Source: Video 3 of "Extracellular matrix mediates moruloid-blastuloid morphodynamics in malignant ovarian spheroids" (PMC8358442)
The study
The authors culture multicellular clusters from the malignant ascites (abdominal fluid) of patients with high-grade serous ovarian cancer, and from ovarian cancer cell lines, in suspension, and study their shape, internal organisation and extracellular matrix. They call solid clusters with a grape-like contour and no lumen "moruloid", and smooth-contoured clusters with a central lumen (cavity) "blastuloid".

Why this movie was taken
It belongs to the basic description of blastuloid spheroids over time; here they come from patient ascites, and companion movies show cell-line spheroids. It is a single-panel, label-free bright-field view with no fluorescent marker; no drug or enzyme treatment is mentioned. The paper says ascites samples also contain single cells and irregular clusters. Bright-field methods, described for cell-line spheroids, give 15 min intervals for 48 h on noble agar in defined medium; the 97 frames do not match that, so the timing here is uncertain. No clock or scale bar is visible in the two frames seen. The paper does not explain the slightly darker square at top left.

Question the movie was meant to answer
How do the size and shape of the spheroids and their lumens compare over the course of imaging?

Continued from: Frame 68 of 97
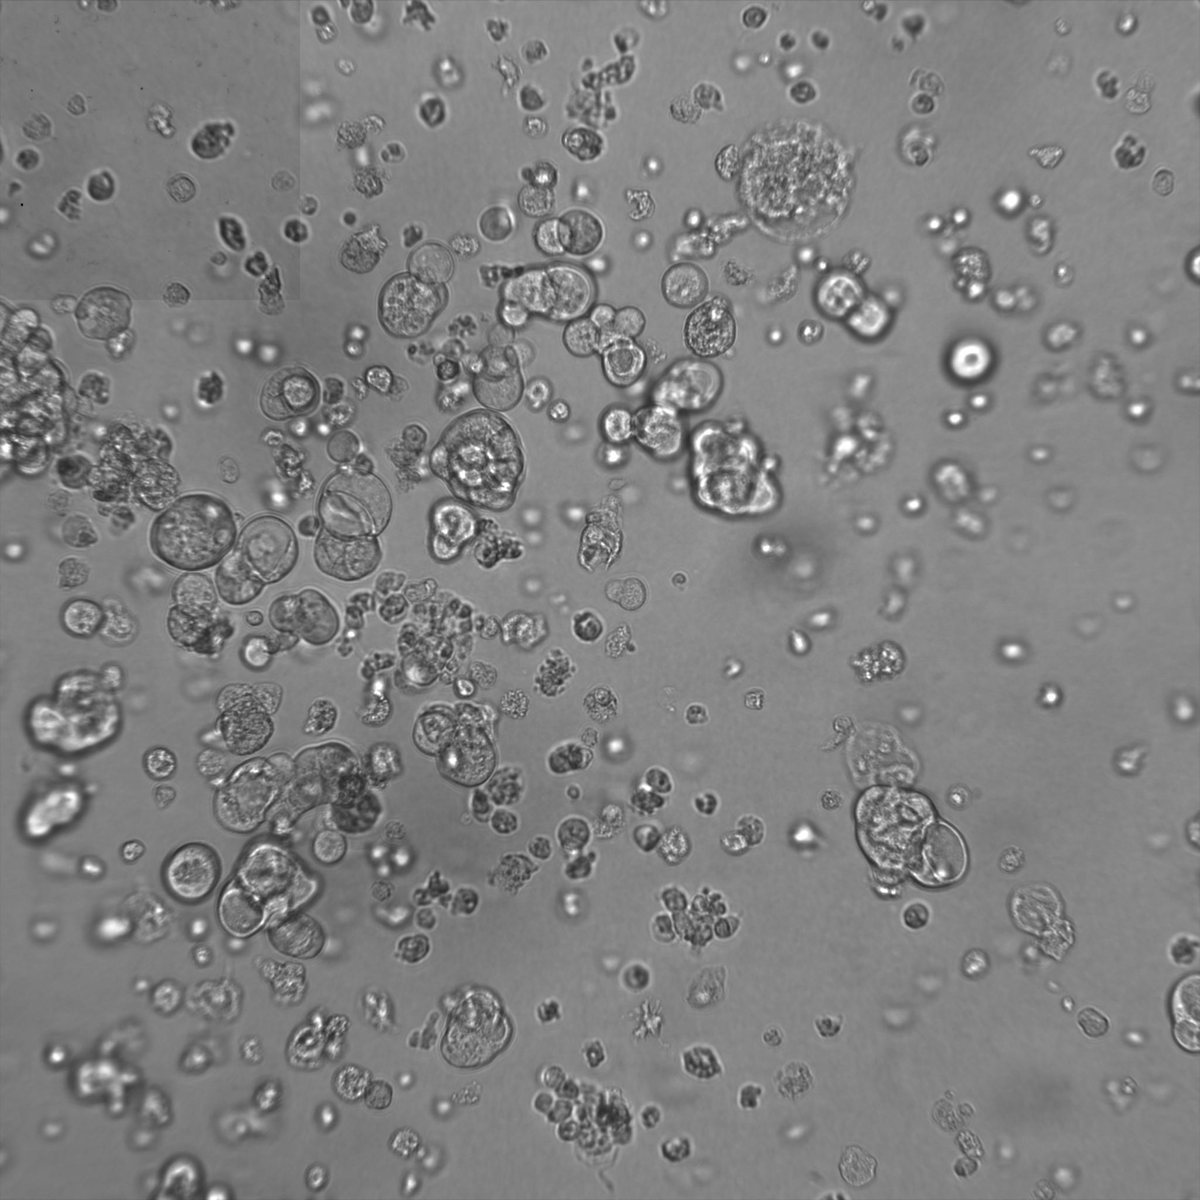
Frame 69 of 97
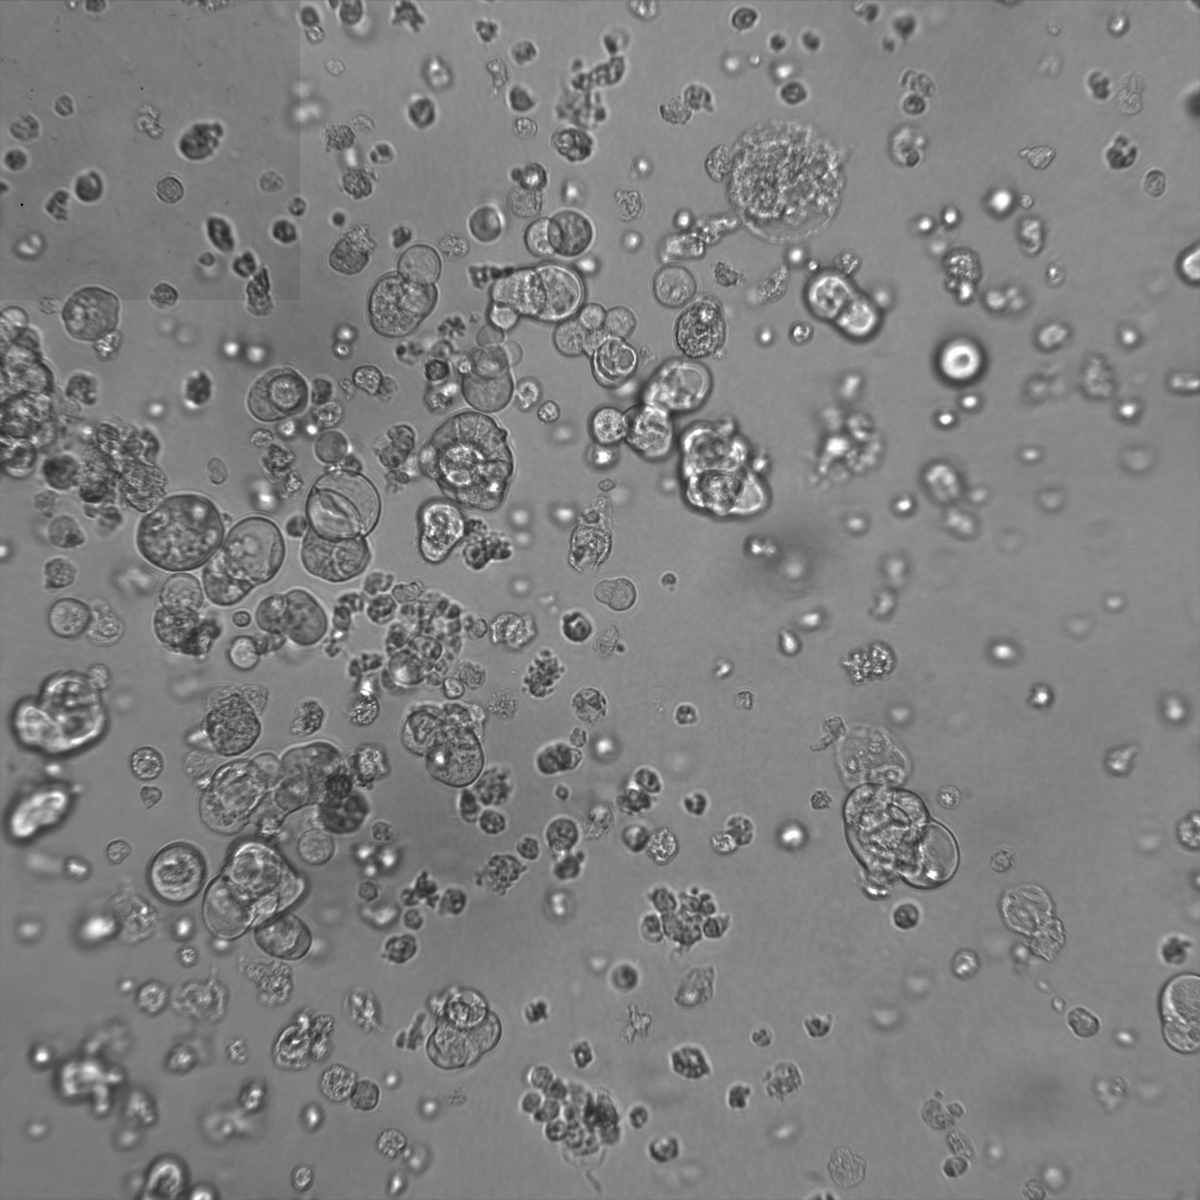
The lower crowded cluster's double-edged body stays mostly contracted after its sudden collapse, regaining only a little width around a ragged, granular interior. A small first gain is what slow refilling would give, and it leaves the reading of a sudden breach intact.

The thick-walled blastuloid candidate again shows a rounded, granular central compartment inside a radially seamed wall of unchanged size. The whole field sharpens in this same step, so its patchiness one frame earlier came from focus, not from the lumen.

A smooth oval cluster farther down becomes more distinctly three-lobed without obvious change in overall size. Its cells may be rounding up as shared contacts shorten, but the focal shift could also expose lobes that were already there.

The crowded-side clear sphere keeps its diameter and its lens, and its elongated neighbour remains a two-part body, so neither shows fusion or fluid loss. On the sparse side, granular material still overlaps the newer sphere's base while its outer edge holds.

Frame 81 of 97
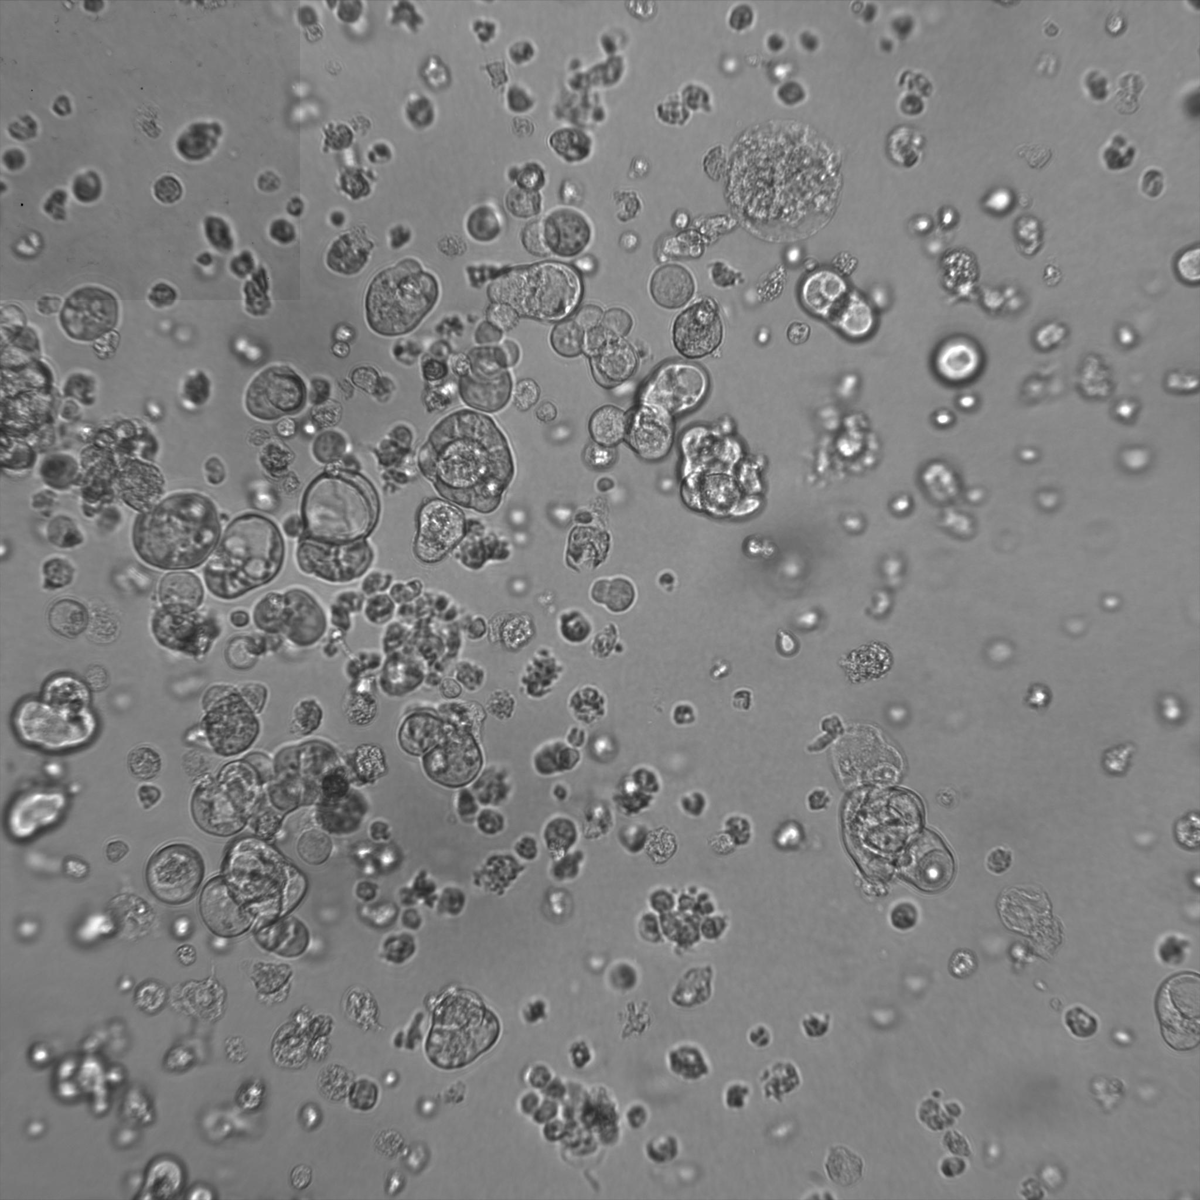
Fluid spaces are emptying and refilling at different sites while the thick-walled blastuloid candidate keeps its size, seamed wall and granular cavity. The lower crowded body widens for several frames, collapses again in a single step by about a fifth, then slowly regains its reach. Repeated sudden loss and gradual recovery favours leakage and refilling of a lumen over rolling.

An upper granular oval takes back the clear sphere on its top: over about ten frames the sphere shrinks steadily to a low cap, and rounded inclusions lie beneath it. A retracting bleb or a deflating compartment fits this smooth decline better than turning.

The crowded-side two-part body is back in one smooth outline, a clear oval bordered by granular cells, with rounded inclusions later; restored adhesion probably holds it, though fusion remains unproven. In the neighbouring clear sphere, the lens widens until its curved edge runs close to the outer wall, while the sphere itself becomes about a twentieth wider. The inner compartment therefore expands mainly at the expense of the space around it, perhaps with some net inflow. Farther down, the three-lobed cluster regains a smoother contour.

On the sparse side, the newer sphere's clear space breaks up, then re-forms somewhat smaller around a rounded inclusion.

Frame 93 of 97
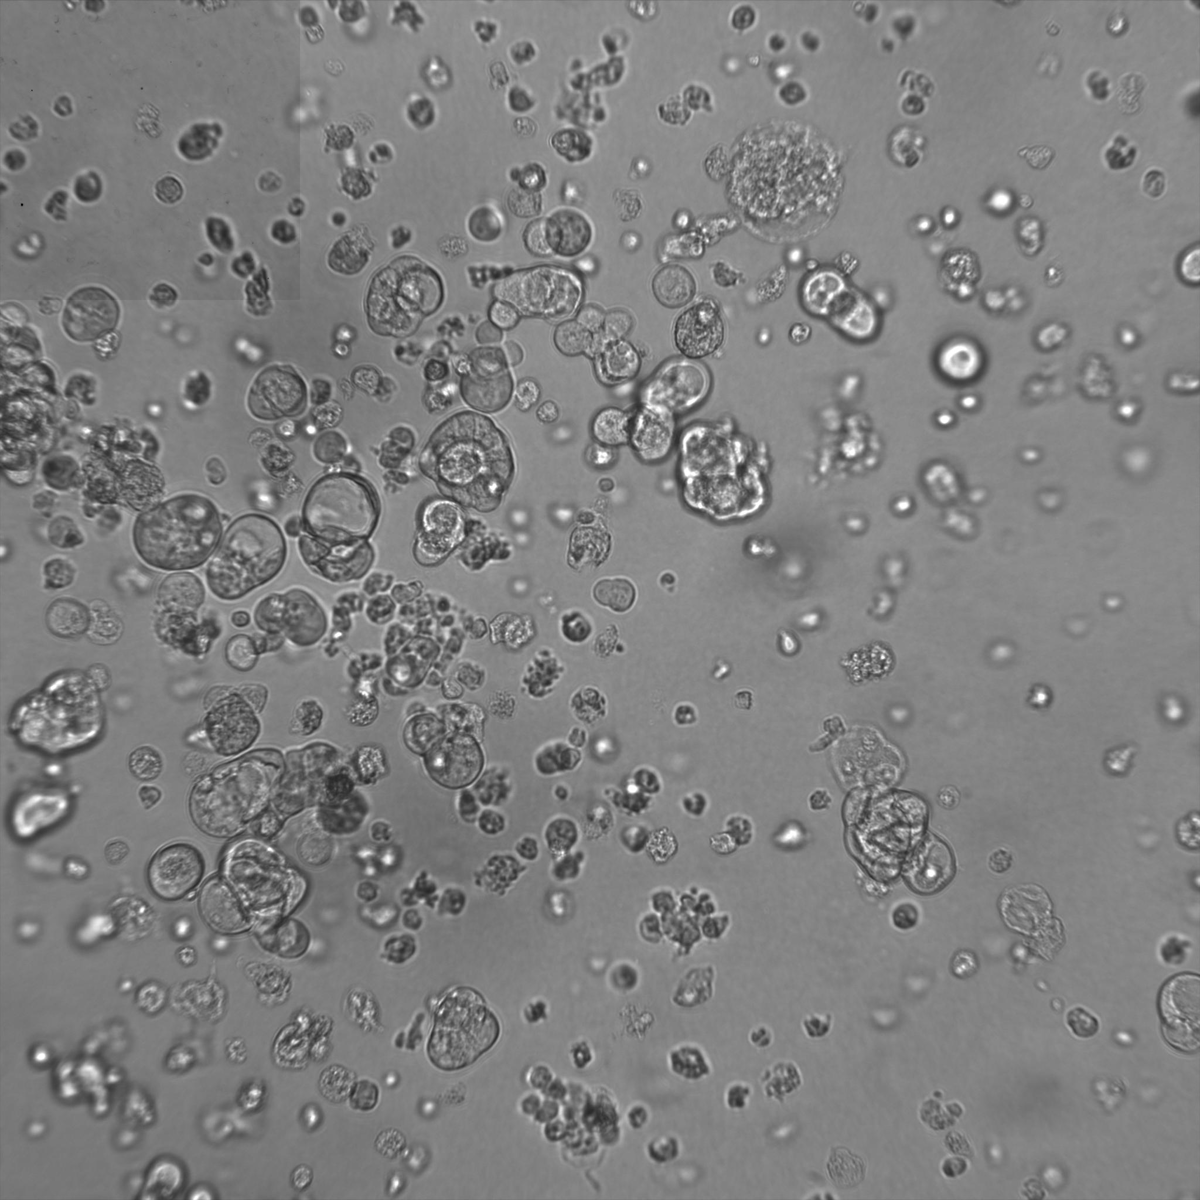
Several clusters are compacting by pulling their cells together. At the edge of the crowded side, a two-lobed body, one part clear and one granular, first puts out a small side lobe, then fills its cleft and ends as one partitioned outline. The bright moruloid cluster beyond the blastuloid candidate also gets a smoother contour over its inner borders. Cortical contraction and spreading adhesion probably drive both; the partitions argue against cell fusion, though turning may contribute.

The lower crowded double-edged body broadens into a long, smooth oval late in the interval, through refilling or by taking in a neighbouring lobe. A granular oval beside the blastuloid candidate gains a rounded compartment with little overall swelling, so space is probably being redistributed inside it.

On the sparse side, the newer sphere loses its inclusion but not its volume, while its partner loses its clear margin and becomes more tightly seamed, suggesting contraction. The crowded-side clear sphere keeps its diameter. The thick-walled blastuloid candidate also holds its size, and its cavity becomes more sharply ringed, further supporting a durable lumen.

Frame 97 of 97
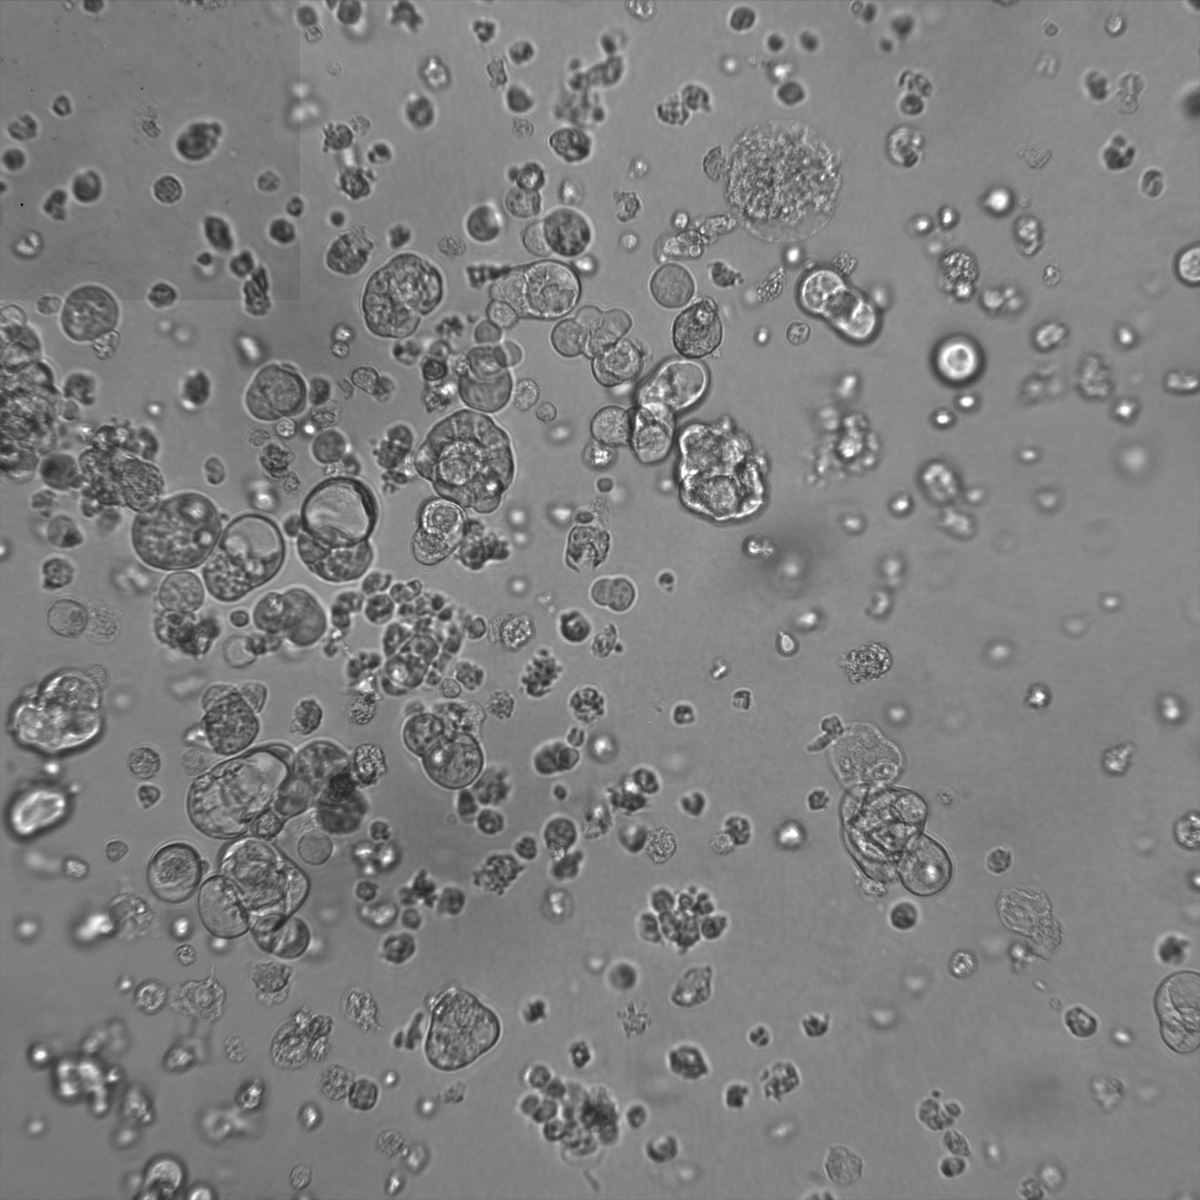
One compartment is still filling while most clusters only reshuffle their contents. The lower crowded body, at its full reach again, pushes out a clear, smooth bulge on the side facing its neighbours, which enlarges over successive frames; continued fluid entry fits this, though a neighbouring lobe could be contributing. In the crowded-side elongated body, the clear compartment rounds up as granular cells gather at the opposite pole, with small rounded bodies between them. Cells are probably retracting from around a fluid space. The lower oval cluster that had been three-lobed smooths its contour and shows fewer partitions, consistent with tighter adhesion, not proven fusion. An elongated body near the upper clusters instead shows a clearer lobe beside a rounded granular part.

The newer sparse-side sphere looks rounder and less covered by its partner, without clear inflation. In the crowded-side clear sphere, the inner compartment still nearly fills the envelope.

The thick-walled blastuloid candidate ends with similar size, radial seams and a ringed granular cavity. Stronger adhesion or matrix support might keep it steady. It may instead sit in a contracted state: in OVCAR3 blastuloids, wall cells are tall when the lumen is collapsed and flat when it is expanded (PMC12590526). Bright-field imaging cannot separate these.

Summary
Ascites tumour cells survive afloat by holding onto one another. In hollow clusters, fluid entry probably inflates a cavity while adhesion, cortical tension and leakage limit it. The thick-walled blastuloid candidate kept its size to within about 5%. Its granular cavity looked obscured only when the whole field lost focus (frames 9–20, 35–36, 68), so nothing suggests it closed. Other bodies were less stable. A pale body in the lower crowded cluster contracted around frames 11–18, widened slowly, then collapsed within single frames (39–40, 67–68, 73–74) and widened again each time. The large sparse-side sphere narrowed by about a quarter over frames 32–36 and did not recover. Its partner lost its clear compartment near frame 42 and put out a lobe that was a clear sphere by frame 62. A smooth oval roughened near frame 55 and shrank to a remnant. A crowded-side sphere repeatedly gained and lost an inner bulge from the first frames onward; later the inner compartment nearly filled it, while the sphere ended its growth about a tenth wider than at the start before narrowing slightly. The clear-and-granular pair beside it took on one shared outline, seemed to split near frame 57, and rejoined. No clock is visible, so I give times as frames; at 15 min each they would span about 24 h.

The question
The movie answers this in part: size and lumens fluctuate body by body, with no common trend of growth or shrinkage. The thick-walled candidate keeps nearly the same size, a rounded, slightly angular shape and a recognisable cavity (frames 1, 28, 66, 97). The lower crowded body follows a sawtooth, with its free edge pulling in by about a third, a seventh and a fifth in its three abrupt collapses and recovering over roughly five to twenty frames. That resembles the reversible lumen collapse reported in OVCAR3 blastuloids (PMC12590526), and the companion cell-line movies also show lumens changing size. Other clear compartments deflate (32–36, 41–42, 70–81) or re-form (near 62). Many could be vacuoles or blebs rather than lumens, only one thick-walled body was followed closely, and one focal plane cannot measure volume. Without a scale or clock, sizes and rates are relative.

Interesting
1. The lower crowded body empties in one frame and refills slowly. I am fairly sure of this pattern, since neighbours stay in place, but not of the cause: junction opening, contraction or rupture could each release fluid. In OVCAR3 blastuloids, dye loaded into the lumen is lost on collapse (PMC12590526). The same dye test here, with a junction marker and a myosin inhibitor, would separate these.

2. The crowded-side sphere's inner bulge returns at the same contact (frames 2–36, then enlarging to 81). It could be a cell, a bleb or a vacuole opening and closing. A clear sphere attached to a cell-line spheroid in a companion movie shows a similar inner compartment appearing and vanishing at nearly constant diameter, so this is not peculiar to the patient sample. Three-dimensional imaging with membrane and actin labels would identify it.

3. The thick-walled candidate may be steady because its wall is strong, or because it stays in a contracted, tall-celled state. Confidence is low either way. Longer imaging with E-cadherin and basement membrane labels, and gentle matrix removal, would test whether matrix holds the lumen.

